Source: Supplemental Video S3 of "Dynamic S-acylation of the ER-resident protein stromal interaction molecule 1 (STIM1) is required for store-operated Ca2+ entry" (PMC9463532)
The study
The authors ask whether attachment of a fatty acid (S-acylation) to cysteine 437 of the ER calcium sensor STIM1 affects how it works with the plasma membrane calcium channel Orai1.

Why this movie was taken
It accompanies the TIRF experiments on HEK293 cells lacking STIM1 and STIM2, transfected with Orai1-GCaMP6f (green; calcium indicator fused to the channel, reporting calcium entry at its mouth) and STIM1-mRFP (red). Overlap looks yellow. Videos S3 and S4 go with one figure comparing normal STIM1 and the C437S mutant; S3 is probably normal STIM1, but the file does not say. The protocol is calcium-free medium, 10 µM thapsigargin (TG, empties ER calcium stores) without calcium, then TG with 1 mM calcium. A label marks TG without calcium at 87.72 s; whether calcium is restored in this clip is unsure. Single merged panel; clock 0 to 597.7 s; distinct frames roughly 10 s apart (methods state 5 s). Scale bar 10 µm.

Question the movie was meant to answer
Do the distribution and brightness of Orai1 and STIM1 signals near the plasma membrane change during the treatment, and if so when and where?

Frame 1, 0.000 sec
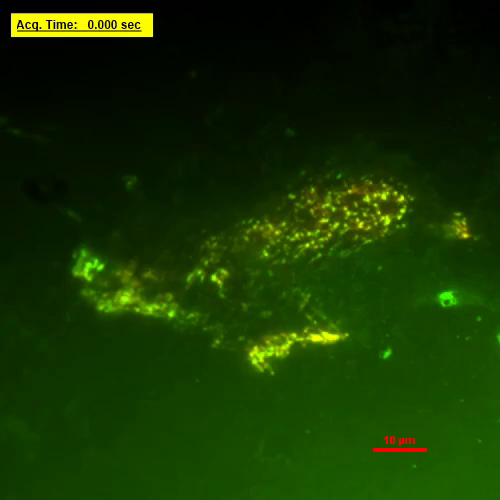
In these HEK293 cells, STIM1 sits in the ER membrane and senses calcium in the lumen, while Orai1 is the channel in the plasma membrane. When the ER store empties, STIM1 loses its bound calcium, oligomerises, extends toward the plasma membrane and traps and opens Orai1 at ER-plasma membrane junctions. Thapsigargin will block the SERCA pump so that the store leaks empty. With both native STIMs deleted, any coupling must depend on the transfected STIM1-mRFP. TIRF excites mainly the adherent membrane and the cortical ER just above it.

The cells are not at a clean, diffuse baseline. Before the drug label, the largest footprint already carries dozens of small puncta where STIM1 and Orai1-GCaMP6f coincide, and neighbouring contact areas hold denser shared patches. Some STIM1 is also spread diffusely between the puncta, perhaps ER not yet engaged at junctions. Calcium-free medium may have partly drained the stores, or overexpression may have favoured pre-formed junctions; one frame cannot separate these. A few spots show Orai1 with little STIM1, possibly channel outside junctions or in cells expressing little STIM1. Because GCaMP6f brightness depends on both channel amount and local calcium, these puncta show co-clustering but do not prove calcium entry.

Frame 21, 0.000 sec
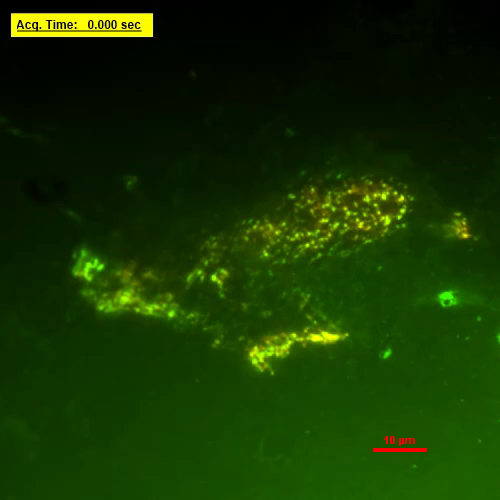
The STIM1-Orai1 system shows no change here, and none could be expected: the acquisition clock still reads 0.000 s, so this is almost certainly the same exposure held on screen. The shared puncta in the large footprint, the denser patches in neighbouring contacts and the spots dominated by Orai1 all keep their places and relative brightness, apart from slight differences attributable to video compression.

This repetition therefore does not show that the pre-drug clusters are stable. Whether they are long-lived junctions, or are still assembling as calcium-free medium drains the stores, can only be judged once the clock advances. The image remains the reference for the thapsigargin response: if store emptying recruits more STIM1, the diffuse STIM1 between puncta should condense into existing or new puncta. Brighter Orai1-GCaMP6f in calcium-free medium would more likely reflect channel gathering or released store calcium than entry.

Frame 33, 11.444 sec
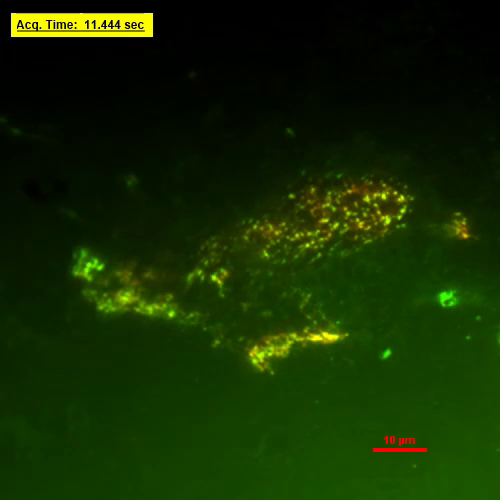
The STIM1-Orai1 clusters are holding steady before thapsigargin. Over this first real interval of about 11 s, the shared puncta of the large footprint keep their positions and spacing, and so do the dense patches in the neighbouring contacts. The puncta are therefore anchored on this timescale, as expected of STIM1 bridging cortical ER to the plasma membrane, and not vesicles passing through the TIRF field. Individual molecules may still exchange within them.

The Orai1-GCaMP6f signal is slightly dimmer, leaving STIM1 relatively more prominent between and within the puncta. Because the cell-free background dims too, photobleaching or an illumination change is the likeliest cause. A small fall in calcium near the channels in calcium-free medium could contribute, but cannot be separated from it. STIM1 shows no clear gain and no new puncta form, so this interval gives no sign that calcium-free medium is rapidly driving further coupling.

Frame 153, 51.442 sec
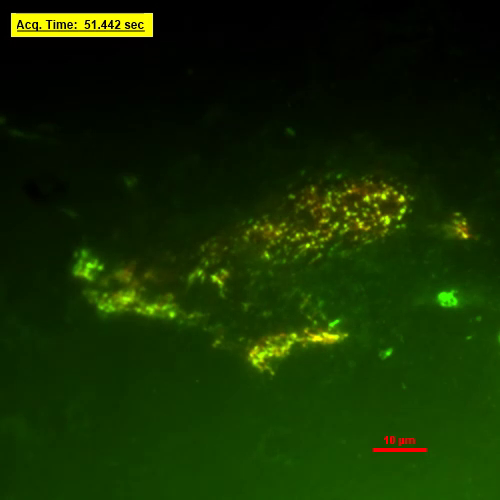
The main STIM1-Orai1 junctions remain anchored through another 40 s without thapsigargin. The shared puncta in the large footprint keep their pattern, and the neighbouring dense patches keep their outlines, so calcium-free medium alone is not visibly building new junctions. Diffuse STIM1 between puncta is marginally weaker without matching growth of puncta, so mRFP bleaching is as likely as recruitment.

The change lies where Orai1-GCaMP6f has little detectable STIM1. Beside the tip of the lower dense patch, a faint spot brightens by about 21 s, becomes a short rod by about 31 s and reaches roughly 1 µm² by 51 s. The isolated Orai1-rich structure further out fills in and brightens, while the smaller one below it only fluctuates, dimming at about 31 s and then largely recovering. Such uncoordinated behaviour argues against a global calcium rise. Probably small membrane protrusions or Orai1-bearing vesicles are moving into and out of the TIRF field; local calcium changes remain possible. Without matching STIM1, these are not evidence of store-operated coupling.

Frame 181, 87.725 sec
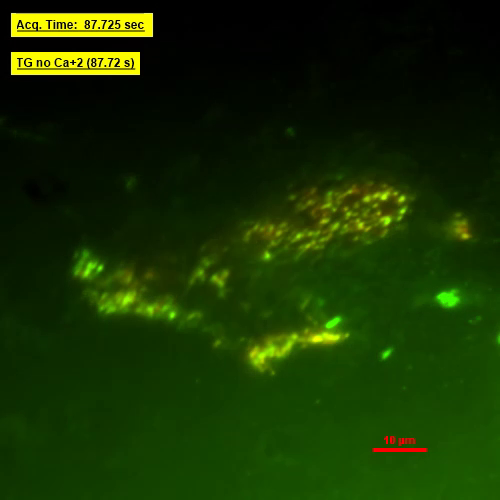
Thapsigargin has only just arrived: the label and the clock coincide at about 87.7 s, so store emptying by SERCA block can hardly have begun, and this frame serves mainly as the drug's time zero. No image is shown between about 51 and 88 s. The STIM1-Orai1 junctions of the large footprint and the neighbouring dense patches keep their overall arrangement, with no clear new cluster. Their puncta look longer and partly merged, but nearly all are smeared along the same diagonal, including those rich in Orai1 alone. That fits movement or defocus as solution was added, not junction growth, and fine brightness comparisons are unsafe here.

Orai1-GCaMP6f does appear stronger in the rod beside the lower patch, which now covers about 3 µm² against 1 µm² before, although blur must inflate that, and in the small isolated structure below and beyond it, which had been fluctuating. Neither gains visible STIM1, so local membrane movement into the TIRF field remains likelier than store-operated coupling, although a local calcium rise cannot be excluded.

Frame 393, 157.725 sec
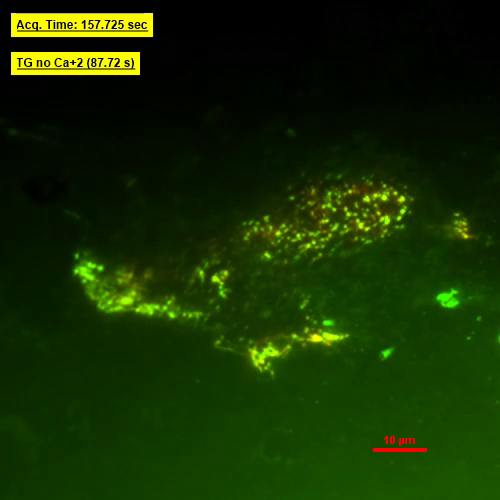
Thapsigargin has now had 70 s to let the stores leak, and STIM1 and Orai1 are gathering together at the left-hand contact. Between about 98 and 137 s, Orai1-GCaMP6f fills the gap between its upper cluster and lower band and roughly doubles there, and STIM1 rises at the same place by roughly 40% before easing slightly. The band also lengthens along the cell edge as a row of puncta. The rise continues past the pre-drug level after focus has recovered at about 117 s, so refocusing alone does not explain it. STIM1-driven trapping is plausible, but closer apposition of that cell edge would raise both signals too. With calcium-free medium outside, calcium entry is not the likely cause.

The lower patch does the opposite: from about 117 s its lobe thins to an open skeleton, losing about a quarter of its STIM1 and somewhat less Orai1, while the STIM1-poor rod beside it shrinks. Such opposite changes point to membrane contact shifting locally on top of any response to store emptying. In the large footprint the streaks resolve into the same puncta, whose number is unchanged; their Orai1-GCaMP6f is about a fifth stronger than before the drug, without matching STIM1 gain.

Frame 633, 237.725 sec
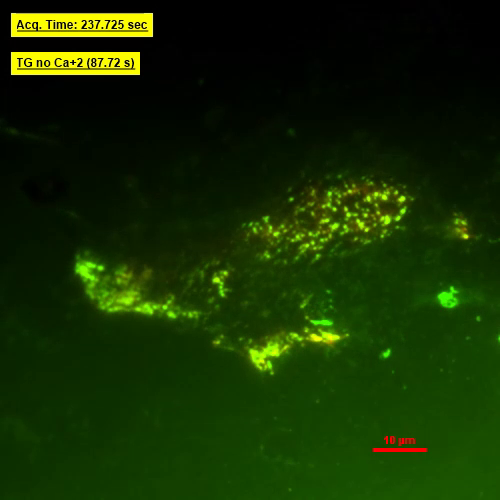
By now, 150 s into thapsigargin, the ER stores are probably well drained, and coupling seems to be consolidating existing STIM1-Orai1 junctions more than spreading to new membrane. The lower patch shows the largest gain: its thinned lobe and the bridge toward its tip gradually refill. Orai1-GCaMP6f there climbs above its pre-drug level, while STIM1 regains only part of what it had just lost, so some of this is recovery of contact. In the large footprint the puncta stay in place and their Orai1 signal edges up, while STIM1 weakens slightly both between and within them. That parallel loss fits mRFP bleaching or a small focus change better than diffuse STIM1 condensing into junctions. The left contact holds its earlier gain, with little further extension.

Orai1-GCaMP6f also appears without clear STIM1. The rod beside the lower patch lengthens to about 3 µm by 198 s and 4 µm by 228 s, reversing its earlier shrinkage, and fine spots and short strands emerge above it from about 178 s. This patchy growth looks more like local membrane spreading or ruffling into the TIRF field than STIM1 trapping. No abrupt cell-wide brightening occurs, as expected while external calcium is absent.

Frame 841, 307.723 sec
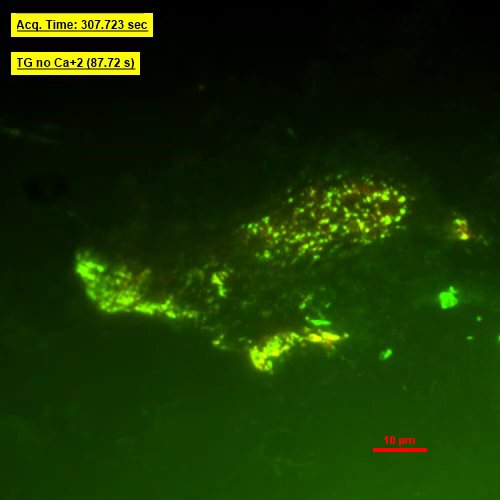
The STIM1-Orai1 junctions of the large footprint are approaching a plateau 220 s into thapsigargin. Their puncta stay in place at about the same number and size, gain a little more Orai1-GCaMP6f, and show no clear STIM1 gain. The timing resembles endogenous STIM1 in HeLa cells, whose accumulation after thapsigargin in calcium-free medium is half complete by about 2 min and complete within about 4 min (PMC7958290), although there puncta also multiply. The lower patch continues to gain both proteins: its lobe becomes more compact and the bridge toward its tip more continuous. The small contact beyond the large footprint also begins to gain both, after weakening in STIM1 earlier. In the left contact, fine puncta become clearer within the inner area. Joint gains suggest recruitment or closer ER-membrane contact, not bleaching.

The STIM1-poor rod shortens slightly, and the fine Orai1 spots above it rearrange without spreading further, which still favours local membrane movement. In the last 10 s the Orai1-GCaMP6f channel lifts slightly across the whole field, but equally in cell-free areas, so this is background light and nothing here indicates calcium entry.

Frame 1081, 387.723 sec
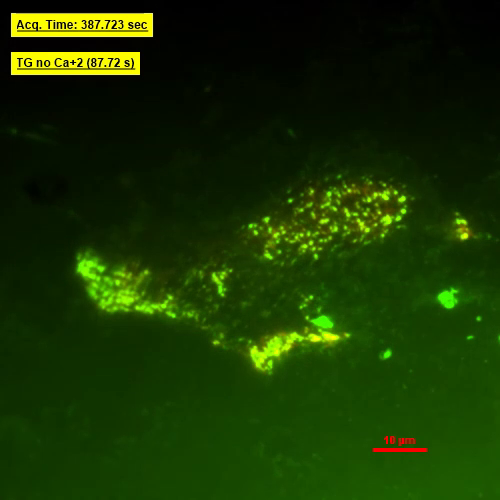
The STIM1-Orai1 junctions of the large footprint have settled into a plateau 300 s into thapsigargin, with shared puncta holding their number, places and brightness apart from a few fading along the lower edge. The cell edges have not settled. The lower patch still gains both proteins by roughly a tenth, now exceeding its pre-drug STIM1 signal. The inner area of the left contact brightens in both as it resolves into finer puncta, and the small contact beyond the footprint strengthens too. STIM1 and Orai1 may still be joining junctions there, or the edges may be pressing closer to the glass; rising STIM1 argues against bleaching as the explanation.

The clearest event is in Orai1-GCaMP6f without matching STIM1. The thin rod beside the lower patch starts thickening at about 338 to 348 s and becomes a smooth, very bright lobe roughly 4 by 2 µm, more than doubling its area. This smooth shape, unlike clustered junctions, suggests a membrane bleb or flap settling onto the glass, possibly with raised local calcium. Because the change is confined here and the label still reads calcium-free, it is poor evidence for store-operated entry.

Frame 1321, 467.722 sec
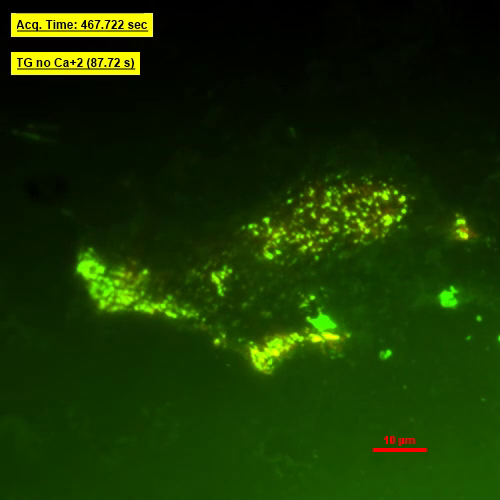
The STIM1-Orai1 junctions in the large footprint remain on their plateau 380 s into thapsigargin, and the lower patch's lobe has now levelled off too, while the membrane at two cell edges is being remodelled. Shared puncta keep their places without clear gain, so continued store depletion is not visibly adding junctions there.

The Orai1-GCaMP6f flap beside the lower patch keeps growing, gradually at first, to about 5 by 4 µm, with its area rising by more than half. It becomes angular and sends a point toward the fine spots above it, which favours a flap spreading on the glass over the rounded bleb I also suggested. STIM1 does not enter it. The adjoining tip of the patch loses some STIM1 as faint STIM1-containing spots strengthen beneath it, so the local contact is probably rearranging too.

Orai1-GCaMP6f also brightens at the upper end of the left contact, which closes into a ring-like patch. Here, unlike in the flap, STIM1 rises by about a tenth alongside Orai1, so growth of a shared junction or closer membrane contact is likelier than spreading of ER-free membrane. Without a synchronous rise elsewhere, it does not establish calcium entry.

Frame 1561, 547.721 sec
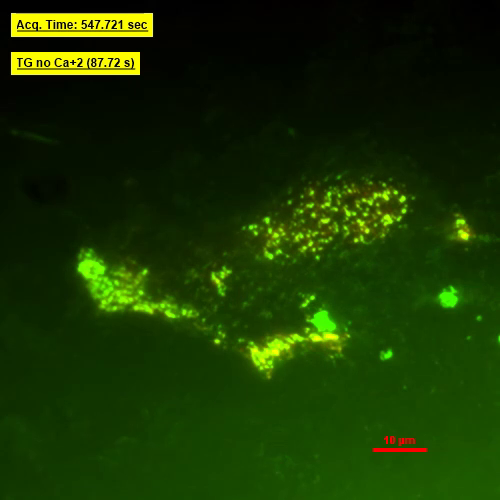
The STIM1-Orai1 junctions of the large footprint stay on their plateau 460 s into thapsigargin, with the puncta in place and no sign of new recruitment. The lower patch is rearranging at its margins. Its lobe keeps about the same total of both proteins but grows a tapered, STIM1-containing point, and the STIM1-rich spots beneath its outer tip strengthen into a loose cluster with relatively little Orai1. Cortical ER is probably extending or being pulled along this edge, or the edge is settling on the glass; recruitment of Orai1 has not kept pace.

The Orai1-GCaMP6f flap beside that patch changes from spreading to reshaping. Its point thins and withdraws by about 508 s with little change in area, so the earlier advance toward the fine spots was transient; then the body becomes taller and blockier and grows by about a quarter. The ring-like patch on the left contact keeps brightening in Orai1-GCaMP6f, while its STIM1 levels off. Without a synchronous rise across junctions, these changes still do not indicate store-operated calcium entry.

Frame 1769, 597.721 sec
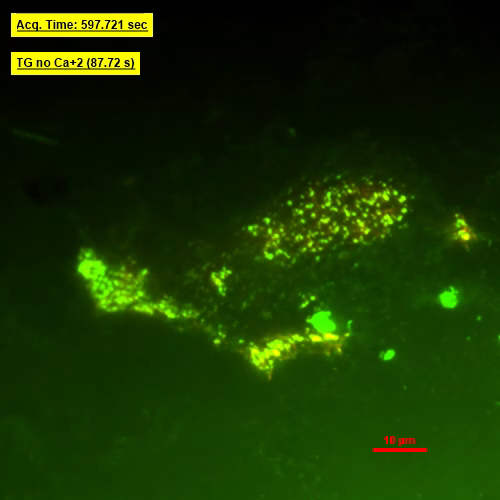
The STIM1-Orai1 junctions of the large footprint stay on the same plateau 510 s into thapsigargin, with puncta still anchored and no new shared clusters. Membrane edges keep remodelling. The Orai1-GCaMP6f flap beside the lower patch broadens and rounds toward the left contact, to about 14 µm². A thin Orai1 strand grows at the patch's outer tip from about 568 s, becoming a short hook, and the smaller isolated structure fills in. None of these gains matching STIM1, so local protrusion or settling remains the likeliest reading, with local calcium unresolved. In contrast, the small contact beyond the large footprint gains mainly STIM1 over this interval.

The label still reads calcium-free and no synchronous rise occurs, so this clip probably ends before calcium is restored. Overall, it shows junctions present before the drug, a modest Orai1-GCaMP6f gain in them over roughly the first 220 s, then stability in the large footprint, while the lower patch and left contact gain both proteins for longer. The largest STIM1-free increase is the late, local flap. Calcium entry through Orai1, and any effect of S-acylation, cannot be judged from this movie alone.

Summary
STIM1 senses calcium inside the ER. When the store empties, it oligomerises and traps and opens Orai1 at ER-plasma membrane junctions. In these cells, STIM1 and Orai1-GCaMP6f already share about 100 puncta in the large footprint at 0 s, so some coupling probably precedes the drug. These junctions stay anchored through 51 s in the absence of thapsigargin.

After thapsigargin arrives at 87.7 s, the left contact fills with Orai1-GCaMP6f and STIM1 together between about 98 and 137 s. The lower patch first thins by 158 s, then refills in both proteins until about 388 s, passing its pre-drug level. In the large footprint, existing puncta gain about 30% in Orai1-GCaMP6f contrast by 308 s and then hold, without more puncta or more STIM1. The puncta-bearing tail of that footprint thins, so not every junction persists.

Late changes are local. A STIM1-free Orai1 flap beside the lower patch expands from about 340 s to about 14 µm² at 598 s, probably by membrane settling or protrusion. A ring-like patch on the left contact instead gains both proteins.

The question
The movie answers partly. Distribution and brightness do change: both proteins gain at the left contact (88 to 137 s) and lower patch (158 to 388 s), while the large footprint mainly strengthens existing Orai1 puncta (compare 51, 158 and 308 s). STIM1 shows no clear cell-wide gain; in the large footprint it falls within and between puncta, which mRFP bleaching or focus could explain. The strongest Orai1-GCaMP6f increase, the flap at 388 and 598 s, lacks matching STIM1. GCaMP6f brightness mixes channel amount, membrane proximity and calcium. Pre-formed puncta and blur at drug addition weaken the comparison further. A small step at 308 s also affects cell-free areas, so it is background. The label stays calcium-free to the end. In companion Video S4, calcium restoration has its own label (464.8 s), and one bright cell gains about a third in Orai1-GCaMP6f within a minute, then declines; nothing comparable happens here. Calcium entry is therefore not demonstrated, and neither STIM1 genotype nor S-acylation can be compared from this movie alone.

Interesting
1. Puncta in the large footprint gain Orai1-GCaMP6f between 88 and 308 s while their number, size and STIM1 do not rise. Pre-formed STIM1 sites may be gathering more channel, or leaked store calcium may brighten the indicator. Confidence is moderate, because STIM1 bleaching could hide recruitment. A calcium-insensitive Orai1 tag and a vehicle control would test this.

2. A smooth Orai1-rich flap forms beside the lower patch without STIM1, notably at 388 and 598 s. It may be a bleb or spreading membrane lacking cortical ER. The local gain is certain; its cause is not. A calcium-insensitive membrane marker, an ER marker and actin or myosin inhibitors would separate membrane movement from calcium.

3. As the lower patch reshapes, STIM1-rich spots strengthen along its edge and outer tip from about 468 s, with relatively little Orai1 (598 s). Cortical ER may extend there ahead of Orai1. Confidence is low, as the signal is weak. Two-colour TIRF with a luminal ER marker and separate channels would test it.

